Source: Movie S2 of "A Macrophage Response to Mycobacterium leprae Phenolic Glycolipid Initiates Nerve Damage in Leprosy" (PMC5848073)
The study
The authors inject mycobacteria into transparent zebrafish larvae and image nerves, myelin and immune cells in the living animal. They use Mycobacterium leprae, its relative M. marinum, and M. marinum:PGL-1, which carries six M. leprae genes so that it makes the M. leprae form of a surface lipid, phenolic glycolipid 1.

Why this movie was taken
To follow the myelinating membrane of individual cells over time. Larvae carry a transient mbp:eGFP-CAAX transgene, so that a single oligodendrocyte in the spinal cord has green membrane. They were injected in the spinal cord near that cell, at about 4 days post-fertilization, and imaged at once by confocal microscopy for about 12 h. Two stacked panels: the top appears to be A (M. marinum:PGL-1) and the bottom B (PBS vehicle control); the panels carry no labels. Red, seen in the top panel, is not explained in the caption; it is probably the fluorescent bacteria. Injection sites are out of frame to the left. Scale bar 10 µm; printed clock, relative time, 0:00:00 to 11:39:57.

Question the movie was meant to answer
What does the membrane of a single labelled oligodendrocyte do in the hours after each injection, and do the two conditions differ?

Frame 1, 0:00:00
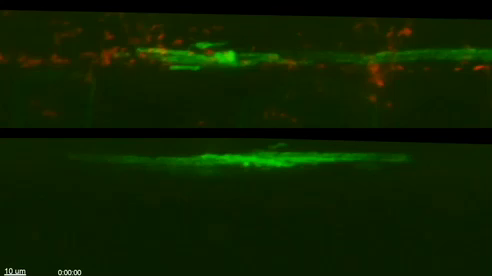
Each labelled oligodendrocyte is wrapping several spinal cord axons at once. Such a cell normally extends processes from one small cell body, and each process spirals around a stretch of axon and compacts into an internode that speeds conduction and supports the axon. At about 4 days, zebrafish sheaths are young and can still lengthen or retract. The mbp promoter reports a cell committed to myelination, and the CAAX anchor puts eGFP in its membrane, so the marker shows sheath shape but not wrap number, compaction or axon health.

The experiment asks whether mycobacteria carrying the leprosy-type PGL-1 disturb this membrane, with PBS controlling for the injection itself.

At the start, both cells hold elongated membrane parallel to the cord's axons. The control's sheaths overlap in a nearly continuous bundle roughly 150 µm long. In the bacterial panel, sheaths are more separate: short segments flank the main bundle, a bright block is probably the cell body or piled-up membrane, and the stretch farther along may belong to this cell or a neighbour. Probable bacteria, singly or in clumps, already lie beside and apparently over the sheaths, though overlap cannot prove contact. These starting differences may simply be cell-to-cell variation, so each cell must be judged against itself.

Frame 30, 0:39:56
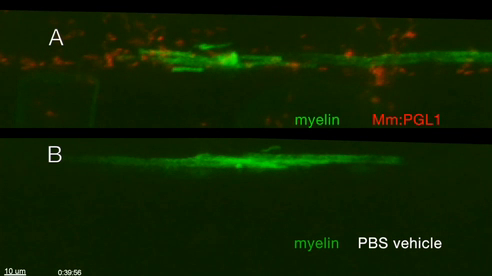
Over the first 40 minutes, neither oligodendrocyte visibly dismantles or extends its sheaths. In the Mm:PGL-1 animal, the two short flanking segments, the bright block and the main bundle keep their relative positions and lengths, so bacteria lying close by have not caused immediate membrane loss. The control's far sheath tip seems to pull back slightly, but its small side process and central bundle shift the same way, which fits tissue drift rather than retraction. Any injury therefore probably needs a slower step, such as a host-cell response, though damage to wraps or axons could go unseen here.

The bacteria are less static: the clusters around the farther sheath are rearranged, and a compact one now sits beside the axon tract where little signal was before. Mycobacteria do not swim, so phagocytes, unlabelled here, may be carrying them; settling after injection or movement through the focal plane could look similar.

The labels confirm the panel identities and that the second marker is Mm:PGL-1.

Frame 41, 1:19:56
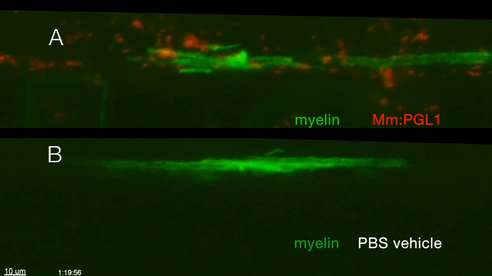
The clearest activity is still around the oligodendrocyte rather than in its membrane: Mm:PGL-1 are being gathered and moved. Scattered bacteria near one end of the sheath bundle first become a compact clump. Twenty minutes later that area is sparser, and a large, rounded cluster sits against the short flanking sheath. If it is the same cluster, it travelled roughly 30 µm, a plausible pace for a crawling macrophage. This strengthens the case for phagocyte transport, although the 20-minute sampling leaves the cluster's identity uncertain and the carrier is unlabelled. Bacteria around the farther sheath mostly stay put.

The neighbouring oligodendrocyte keeps both flanking segments at about their former lengths, so a probable infected phagocyte beside myelin has not yet caused visible loss. Its bright block looks slightly fuller, but a focus change could explain that. The PBS control's far tip has moved out again along with its side process, supporting drift over the apparent earlier retraction.

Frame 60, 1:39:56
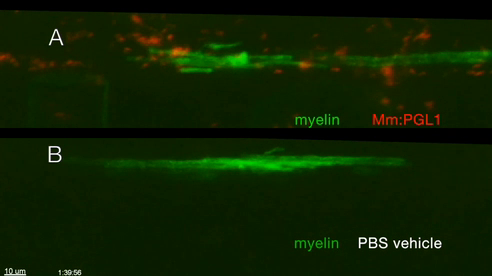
Bacterial traffic continues around a largely stable oligodendrocyte. The rounded Mm:PGL-1 cluster has left the upper short flanking sheath, while an elongated cluster now lies about 20 µm away, toward the injection side, and another sits on the near part of the main bundle. A phagocyte may have turned back and stretched as it crawled. Equally, the rounded cluster may have shifted only a few micrometres onto the bundle while the bacteria already there moved off, as 20-minute sampling cannot tell these routes apart. Either way, these bacteria are not firmly anchored to myelin, whereas several deposits along the farther sheath stay put.

The flanking sheath the cluster left remains intact and about as long as before, so this brief, close encounter caused no visible membrane loss. The bright block is no larger now, which weakens the earlier hint of swelling. The PBS control keeps its bundle and side process, so the two conditions still do not differ clearly in sheath behaviour.

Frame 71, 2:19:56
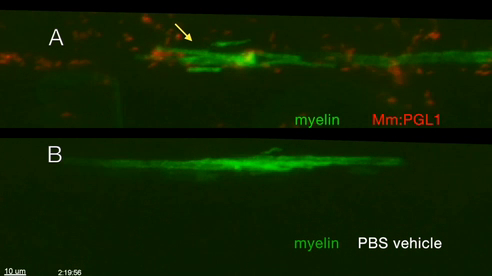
Mm:PGL-1 now reach the thickest part of the oligodendrocyte while its sheaths still hold their shape. First, the bacteria near the injection side regroup into one compact cluster, with smaller deposits around it, at the near end of the bundle. Over the last 20 minutes, bacterial signal also appears over the bright block that may be the cell body. Phagocytes probing the cell could explain both changes, but the carrier is unlabelled and overlap here could mean bacteria above or below the membrane rather than touching or inside it.

An arrow now points toward the upper margin of the bundle. A thin strand there stands out from the sheaths below, with a narrow dark gap between them. It could be an early separation of membrane, but the cluster that had covered this stretch has moved off, so it may simply be uncovered. Both flanking segments keep roughly their lengths and shift a few micrometres with the surrounding tissue. The PBS control is unchanged, so no clear membrane injury separates the conditions yet.

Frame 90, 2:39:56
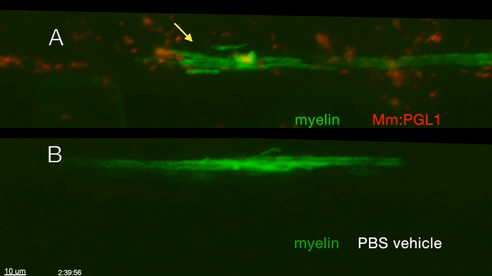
The Mm:PGL-1 signal over the oligodendrocyte's bright block persists, and the bacteria around it are rearranged. Signal that had fringed the block is now concentrated over its middle, while the membrane there looks squarer and more sharply edged. A phagocyte pressed against the cell body, or bacteria taken up by either cell, could produce this, but so could a small change in focal plane. Persistence over two time points makes a chance passing cluster less likely without proving contact.

A large rounded cluster also appears above the gap between the main bundle and the farther sheath, which fits continued phagocyte traffic, though its origin cannot be traced.

The thin strand near the arrow has not peeled farther away: the gap beneath it is less distinct, weakening my suggestion of early membrane separation. Both flanking segments keep their lengths. In the PBS control, the side process looks slightly longer toward its base, perhaps only through focus, and the bundle is intact. The sheaths still show no clear difference attributable to the bacteria.

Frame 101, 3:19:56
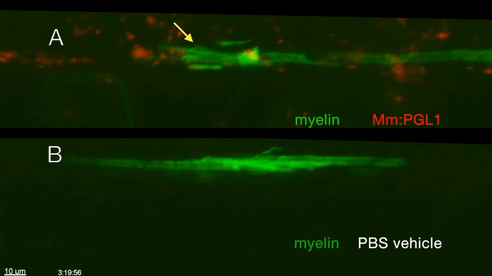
Mm:PGL-1 keep moving along the oligodendrocyte, and its brightest membrane reshapes around them. By 2:59:56 the bacterial signal on the block lies toward the injection side, with a ridge of membrane beyond it. Twenty minutes later the signal is at the block's far upper edge, about 5 µm away, and the membrane bulges on the side it left. A phagocyte pressing or crawling over the cell body could do this. So could a phagocyte that has taken up labelled membrane as well as bacteria, in which case the block may not be the cell body. Focus changes remain possible.

The cluster at the near end of the bundle first rounds up there, then shifts about 12 µm toward the injection side while the sheaths hardly move, which supports active carriage. Its departure exposes the thin upper strand extending past the bundle, favouring uncovering over new peeling. Both flanking segments persist, and the PBS control is essentially unchanged.

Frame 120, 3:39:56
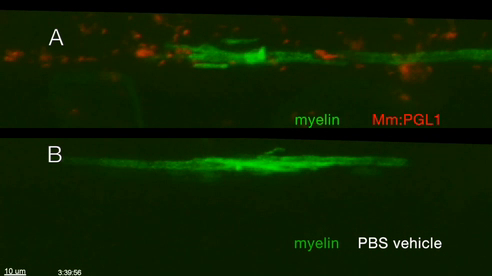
The Mm:PGL-1 signal has left the oligodendrocyte's bright block, but the membrane stays behind. That weakens my suggestion that the block is a phagocyte carrying both bacteria and engulfed membrane, and favours a cell body or piled-up membrane of the oligodendrocyte. A compact, elongated bacterial cluster now lies about 30 µm farther along, at the far end of the main bundle. If it is the same group, it moved at roughly 1.5 µm/min, plausible for a crawling macrophage, though it could have come from elsewhere.

The block keeps a spike on its far side and a hollow beside it where the bacteria had been. A phagocyte may have indented or pulled the membrane there, although a ridge was already present at 2:59:56, and the bacteria may simply have masked this shape.

The upper margin of the near bundle, smooth until now, begins to rise into a low mound. This may be the first sheath deformation, though a slight roll of the tissue could also lift that edge. Both flanking segments keep their lengths, and the PBS control is essentially unchanged, so several bacterial visits have still not produced visible sheath loss.

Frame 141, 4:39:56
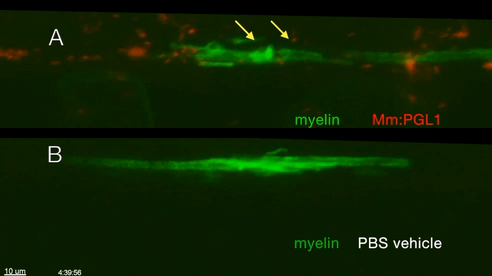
The oligodendrocyte's membrane is now changing shape, the first plausible sheath response in the Mm:PGL-1 animal. Along the upper margin of the near bundle, a low mound at 3:39:56 rises into an arch by 4:19:56 and looks like a small loop around a darker centre by 4:39:56. Just beyond the bright block, under the newer arrow, membrane also bows into a rounded outline. Membrane may be ballooning or folding away from the axon, as injured myelin does in other settings, although tissue rotation or focus could reveal similar outlines, and normal remodelling is possible.

The elongated bacterial cluster at the bundle's far end is gone by 3:59:56, before these shapes become clear, and only small deposits lie near the block. Any effect could therefore be delayed or act through host cells, rather than needing a large cluster in place. The block's spike persists without bacteria over it, so it was not merely masking.

The lower flanking sheath persists, so this is reshaping rather than wholesale loss. The PBS control develops no comparable loops.

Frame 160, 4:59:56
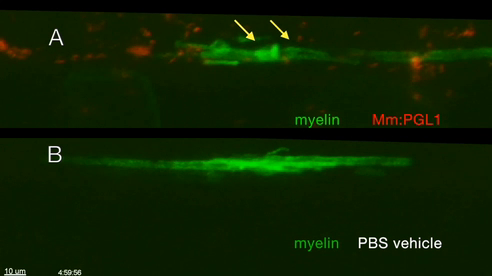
The oligodendrocyte's raised membrane persists and keeps its opening. The small loop on the near bundle still surrounds a darker centre, now under an arch about 6 µm wide, with bright membrane along its base. A hollow that holds over successive time points is more likely a real deformation than one favourable focal plane. Beyond the block, the bowed membrane also remains, but the thinner sheaths 10–20 µm farther out have lost about a quarter of their brightness since 3:39:56, while the near bundle has not dimmed. Membrane there may be thinning or drawing back toward the bowed part, or may be tilting out of focus.

The upper flanking segment looks fainter than its lower partner, which stays bright and keeps its length. This argues against general bleaching and could mean local thinning, but the segment may simply be leaving the focal plane, and an arrow covers part of it.

Mm:PGL-1 lie in a slanted streak at the bundle's near end, probably within or among phagocytes, while the deposit on the farther sheath largely stays put. No large cluster covers the deformed membrane, so nothing here shows bacteria directly pushing it. The PBS control keeps its smooth bundle and side process.

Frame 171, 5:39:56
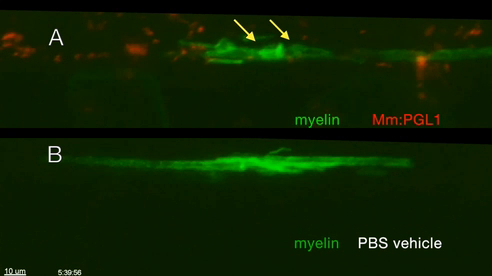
The oligodendrocyte's deformed membrane persists in the Mm:PGL-1 animal and stays open rather than settling back onto the bundle. The darker centre now lies beneath a taller, peaked arch about 7 µm wide. Lasting more than an hour makes a passing tilt less likely and fits membrane held away from its axon, although this marker cannot show whether wraps have separated. The bright block becomes more wedge-shaped, tapering toward the mound while keeping its spike, so remodelling may extend there too. Beyond it, the bowed membrane becomes rounder at its near end, and the sheaths farther out continue to dim, to roughly two thirds of their 3:39:56 brightness. That is the first hint of loss rather than reshaping, although an unseen change of depth could do the same.

The slanted Mm:PGL-1 streak at the near end thins into smaller deposits, while bacteria beside the farther sheath form a more continuous column, perhaps within an elongated phagocyte. The lower flanking segment keeps its length and the upper remains faint, so there is still no wholesale loss. The PBS control's strands shift slightly within the bundle, but none form a similar arch.

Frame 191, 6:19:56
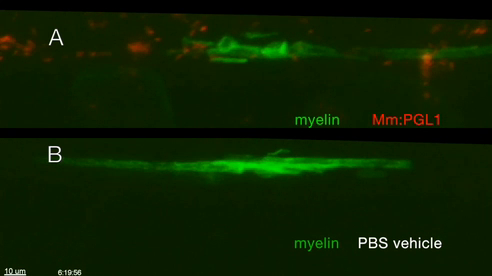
The oligodendrocyte's raised membrane rounds up in the Mm:PGL-1 animal: the peaked arch on the near bundle becomes a loop by 5:59:56, and at 6:19:56 still encloses a darker centre about 6–7 µm across. This shape, now held through successive time points, strengthens the case for membrane ballooning or folding away from an axon. Fluid between wraps, or an unlabelled cell pushed beneath them, could produce it, but this marker cannot distinguish these. Beyond the bright block, the bowed membrane has a rounder near end, a weaker sign of similar change. The block keeps its spike.

The upper flanking segment is clear again, so its earlier faintness was probably focus, with the arrows also hiding part of it, rather than thinning. The lower segment keeps its length.

Most Mm:PGL-1 deposits, including the column by the farther sheath, simply drift with the tissue, and no large cluster covers the loop. The loop can therefore round up without bacteria visibly pressing on it. The PBS control's strands rearrange slightly without forming loops.

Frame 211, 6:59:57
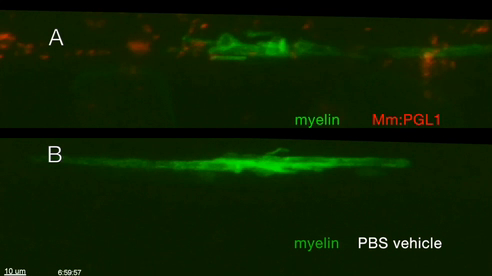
The oligodendrocyte in the Mm:PGL-1 animal holds its raised membrane without visibly enlarging it. The loop on the near bundle keeps its darker centre and about the same width through 6:59:57, so it is now a lasting deformation rather than a swelling that keeps growing. Whatever holds it open, perhaps fluid or an unlabelled cell, has neither been cleared nor pushed further.

The bright block changes more, and mainly in the last 20 minutes: its smooth wedge becomes duller and streaked on the side facing the loop, while the spike persists. Membrane there may be folding or spreading into thinner layers. However, the lower flanking sheath dims at the same time without shortening, so a focus shift probably contributes and the dimming is not evidence of membrane loss.

Mm:PGL-1 near the bundle stay largely in place, while the column at the farther sheath now extends above it too, perhaps as a phagocyte shifts across the tract. The PBS control's side process looks more hooked, which may be ordinary process movement, but its bundle forms no loops.

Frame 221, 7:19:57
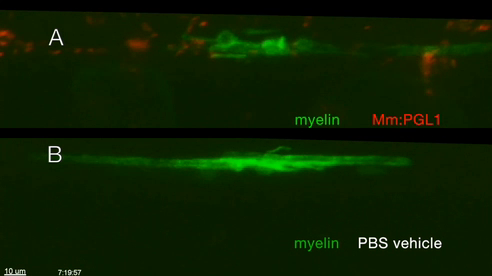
The oligodendrocyte's bright block rounds up in the Mm:PGL-1 animal while the raised loop begins to widen. On the side facing the loop, the block's dull, streaked membrane becomes a brighter, smoothly domed lobe about 6 µm across, pressed against the persistent spike. Membrane may be bunching there, or the cell body swelling. The reversal within 20 minutes argues against my earlier suggestion of spreading into thinner layers, and part of both changes may be focus.

The loop looks rounder and slightly wider, about 8 µm across rather than 7, with its darker centre kept; one time point cannot yet separate swelling from focus. The membrane bowed beyond the block looks more compact, and the thin sheath extending past it has fallen to less than half its 3:39:56 brightness. The farther sheath has dimmed by about a third in the past two hours as well, while the bacterial column beside it has not. Myelin may therefore be fading along this stretch, though a slight change of depth remains possible. The lower flanking segment keeps its length.

Mm:PGL-1 above the farther sheath largely disappear while the column below remains, and more signal gathers farther along above the tract. A phagocyte could have carried them there, but the link is untracked. The PBS control keeps its bundle and hooked process, without loops or rounding.

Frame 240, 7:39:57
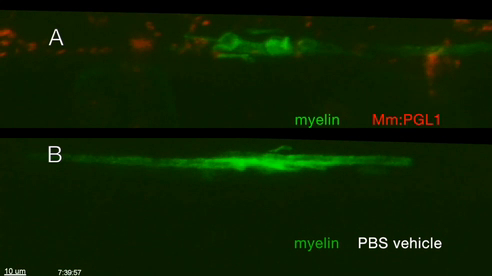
The oligodendrocyte's membrane deforms further in the Mm:PGL-1 animal, now at several places at once. The loop on the near bundle opens into a broader, tilted outline nearly 9 µm across, with a bright band of membrane along its lower edge and its darker centre still enclosed. Beyond the bright block, the bowed membrane closes into a rounder profile with a dimmer middle, firming up what was a weak sign of a second loop. Fluid between wraps or membrane lifting from axons could produce both, though a small tilt of the tissue may contribute.

The lower flanking sheath loses about 2 µm of its straight length as its far end bends into a short spur. Membrane may be peeling or curling there, although a faint speck lay nearby before and may simply have come into focus. The block stays rounded with its spike.

Most Mm:PGL-1 deposits drift about 2 µm with the tissue, so these changes need no new bacterial arrival. The PBS control's strands blur slightly, but its bundle forms no loops.

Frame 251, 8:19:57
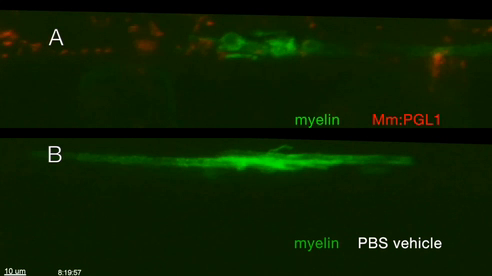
The oligodendrocyte's raised membrane swells into a rounder, closed ring in the Mm:PGL-1 animal. The tilt seen at 7:39:57 resolves by 7:59:57, but the widening does not: by 8:19:57 the ring is about 9–10 µm across, against about 7 µm at 6:59:57, and membrane still surrounds the darker centre. Rounding while growing fits fluid collecting between wraps or an unlabelled cell expanding beneath them, and the marker cannot tell these apart. In other zebrafish and rodent models, myelin swellings can resolve or precede sheath loss [PMC7618902]. The profile beyond the bright block keeps a dim middle, making a second ballooned region more convincing, and little elongated membrane remains past it.

The lower flanking sheath's bent spur becomes a knob by 7:59:57, then a small bead near the sheath's line. Its straight part is now about 12 µm rather than 16 µm, so the spur's shrinkage is not a return to the earlier shape; membrane may be curling or drawing in. The block turns patchy and ragged in the last 20 minutes, perhaps as membrane folds or breaks up, though one time point cannot establish fragmentation.

Mm:PGL-1 persist beside the ring and the lower sheath's near end, with no large cluster covering the ring. The PBS control's side process bends slightly, but its bundle remains elongated and forms no rings.

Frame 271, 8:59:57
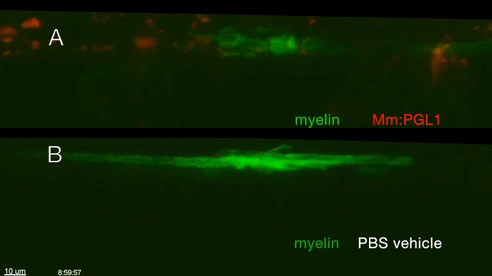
The Mm:PGL-1 animal's oligodendrocyte is losing visible membrane as well as reshaping. Its total labelled signal drops by about a fifth between 8:19:57 and 8:59:57, continuing a decline under way since about 6 hours, to roughly half its early level. Bacterial signal does not fall over the same 40 minutes and the control's membrane is steady, so thinning or loss becomes more plausible, although a small change in depth could affect the two markers differently. The farther sheath is also fading, so the decline is not confined to this cell's deformed parts.

The bead at the lower flanking sheath's far end hangs about 3 µm off its line at 8:39:57 and is a small arch by 8:59:57, while the sheath itself is dim and patchy. That fits membrane lifting or folding at a sheath end. The bright block regains a smooth, compact outline, which argues against the fragmentation I raised, and its brightest membrane gathers around the spike. The ring stays wide, close to 9 µm, around a darker centre.

Mm:PGL-1 collect into larger clumps toward the injection side, perhaps within phagocytes, while deposits beside the ring and farther sheath persist. The PBS control keeps its bright bundle and side process.

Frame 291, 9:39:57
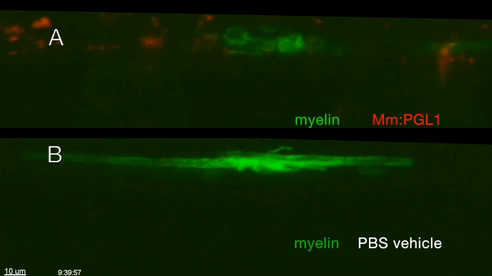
The Mm:PGL-1 animal's oligodendrocyte settles one deformation but keeps its ring and goes on fading. By 9:19:57 the small arch at the lower flanking sheath's far end has flattened, and at 9:39:57 the sheath runs as a thin, nearly straight trace close to its former length, though at only about a quarter of its 6-hour brightness. The sheath end may lift and settle, but the membrane outlining it is sparser, or lies farther from focus.

The bright block's long-lived spike blunts into a rounded lobe, still the block's brightest part, set off from the rest by a small dark notch. The pulled-out membrane may be losing tension or folding inward, perhaps as a phagocyte lets go, but softer focus may contribute. The raised ring keeps its darker centre and now measures about 10 µm across, so a deformation that began as a loop near five hours ago has grown rather than been repaired. The rounded profile beyond the block becomes too faint to outline clearly.

Most Mm:PGL-1 deposits shift about 3 µm together with the membrane, which is tissue drift rather than carriage. The PBS control keeps its elongated bundle and hooked process at steady brightness, so rings and fading remain confined to the bacterial condition.

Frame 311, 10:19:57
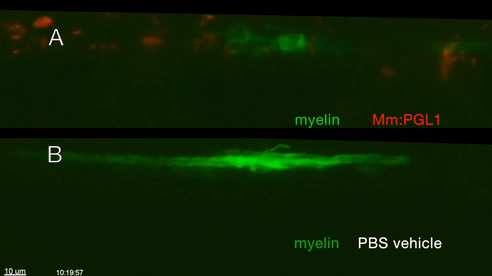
The Mm:PGL-1 animal's oligodendrocyte holds its main deformations while its labelled membrane keeps declining. The raised ring still surrounds a darker centre at its widened size, though its outline is fainter. At the bright block, the far lobe sharpens to a peak again by 9:59:57 and is squarer at 10:19:57, with the dark notch still dividing it from the rest. My suggestion that the pulled-out membrane was losing tension, perhaps as a phagocyte let go, is therefore weakened; this membrane probably keeps folding and shifting, or moves in and out of focus.

The lower flanking sheath loses its crisp line and becomes dim and patchy. Apart from one brief brightening near 8:20, it has faded steadily since about 7 hours. Total labelled membrane falls by roughly another quarter in these 40 minutes, while bacterial signal nearly holds. This favours thinning, although a depth change could still contribute.

A Mm:PGL-1 cluster now lies about 10 µm below the tract, between the block and the farther sheath, where only faint signal lay nearby. A phagocyte may have brought it there, while the column at the farther sheath stays put. The PBS control's bundle looks slightly wavier, but keeps its length and side process and forms no rings.

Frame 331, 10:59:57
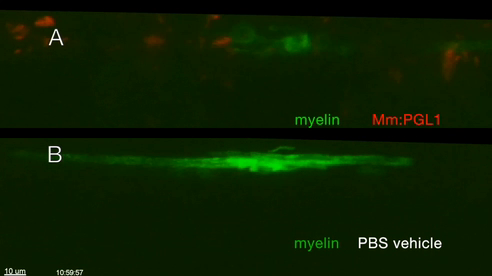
A compact Mm:PGL-1 cluster approaches the oligodendrocyte's ring from the injection side while the labelled membrane there grows harder to resolve. At 10:39:57 a small new cluster lies about 18 µm short of the ring's near end; by 10:59:57 it is gone from there and an elongated clump about 9 µm long sits against the ring. If they are the same bacteria, they travelled at just under 1 µm/min after drift, which fits a crawling phagocyte. The scattered bacteria that had stayed at the ring's near end for hours mostly disappear at the same time, perhaps gathered up, although the carrier is unlabelled and a focus change could contribute.

The ring dims and its centre is less distinct, and the lower flanking sheath is reduced to a faint, broken line. This extends a fade of several hours rather than starting a new one, so thinning is plausible, yet the block and the farther sheath dim too. Focus, depth or bleaching may contribute and loss remains unproven. The block is more rounded by 10:39:57, with its far lobe still attached, so folding there continues.

The cluster below the tract fades, while the column at the farther sheath stays. The PBS control's side process flattens and its bundle's lower edge shifts slightly, but its sheaths stay bright and elongated, without rings.

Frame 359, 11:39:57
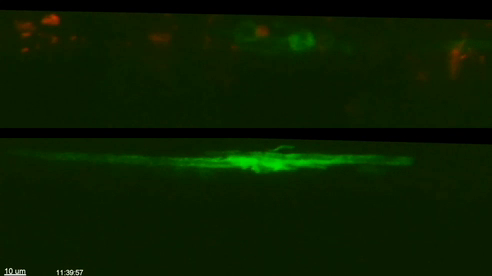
A compact Mm:PGL-1 cluster crosses the oligodendrocyte's ring as the remaining labelled membrane becomes more rounded and faint. The elongated clump leaves the ring's near end, rounds up within the ring's outline by 11:19:57 and lies toward its far side by 11:39:57. That is about 17 µm beyond tissue drift and in line with its earlier approach, if it is one cluster, so an unlabelled phagocyte is the likely carrier. Nothing shows it engulfing myelin, and the ring formed hours earlier.

The block is now a dim, rounded profile with a darker interior, and the lower flanking sheath is no longer a resolvable line. Labelled membrane around this cell has fallen to about a sixth of its starting signal. The farther sheath has also faded, while bacterial signal is a little under half its starting level. The larger fall in membrane makes loss plausible, but the shared dimming means that tissue depth probably contributes, and bleaching is not excluded.

The PBS control keeps its bright, elongated bundle and side process, with no net dimming. Over the movie, sheaths deform into lasting rings only in the bacterial animal, after a delay of hours. One cell per condition, without wild-type M. marinum, cannot attribute this to PGL-1 or establish demyelination.

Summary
An oligodendrocyte wraps several axons with sheaths that remain plastic when young. The mbp-driven membrane marker shows their shape, but not compaction or axon health.

In the Mm:PGL-1 animal, sheaths stay elongated for about 3.5 hours while bacterial clusters shift around them, probably carried by unlabelled phagocytes. Membrane on the near bundle then rises: a mound at 3:39:56, a loop by 4:39:56, and a ring about 7 µm across at 6 hours that widens to about 10 µm by 9:39:57. A second rounded profile closes beyond the bright block, the probable cell body, at 7:39:57. The elongated membrane farther out dims from about 4.5 hours and has largely gone by 8:19:57. From about 6 hours the cell's total labelled signal falls steadily, to about half by 8:59:57 and a sixth by 11:39:57, when mainly dim, rounded membrane remains with a bacterial cluster over the ring. The farther labelled sheath fades over the same hours.

The PBS control keeps its long, bright bundle and side process throughout. Sheath elongation is thus lost only in the bacterial animal, after hours rather than at first proximity.

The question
The movie answers partly. The two cells clearly differ in shape: after Mm:PGL-1, membrane reorganises from elongated sheaths into rounded profiles, whereas after PBS it stays elongated. Both are elongated at 0:00:00 and 2:39:56; the bacterial animal's near bundle is arched at 5:39:56, and rounded profiles are plain at 8:19:57, without a counterpart in the control.

Loss of membrane is likely but less certain. The fade is gradual, begins before bacterial signal declines and ends deeper (a sixth against a little under half), and the control shows no net dimming. But the bacteria dim too in the last hours, so a change in depth probably contributes, and bleaching is not excluded. One cell per condition cannot establish reproducibility, and without wild-type M. marinum the effect cannot be assigned to PGL-1. Demyelination and axon injury are not shown directly.

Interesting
1. The ring forms and grows for hours without a large bacterial cluster covering it. Fluid between wraps, or a diffusible product of phagocytes, could deform the membrane; in other models, myelin swellings can either resolve or precede sheath loss [PMC7618902]. I am confident of the growth, not the cause. Label axons and macrophages, examine the ring by electron microscopy, and deplete macrophages or block nitric oxide production.

2. Bacterial clusters cross the tract while other deposits drift with the tissue. The last approaches from the injection side and passes over the ring between 10:39:57 and 11:39:57, at about 0.5–1 µm/min. Phagocytes probably carry them, perhaps attracted to altered myelin; confidence is moderate for carriage, low for attraction. The study's companion recordings show labelled macrophages moving along the infected cord. Use such a reporter with faster volumetric imaging on single labelled oligodendrocytes, and compare visits to deformed and intact sheaths.

3. The control's faint injection-side end appears to extend roughly 15–20 µm, mostly after about 5 hours, while its far tip barely moves. Sheaths may still be growing, so Mm:PGL-1 could also impair growth. Confidence is low because the bundle brightens too, and focus could reveal an existing tail. Measure individual sheath lengths in three dimensions across many cells.

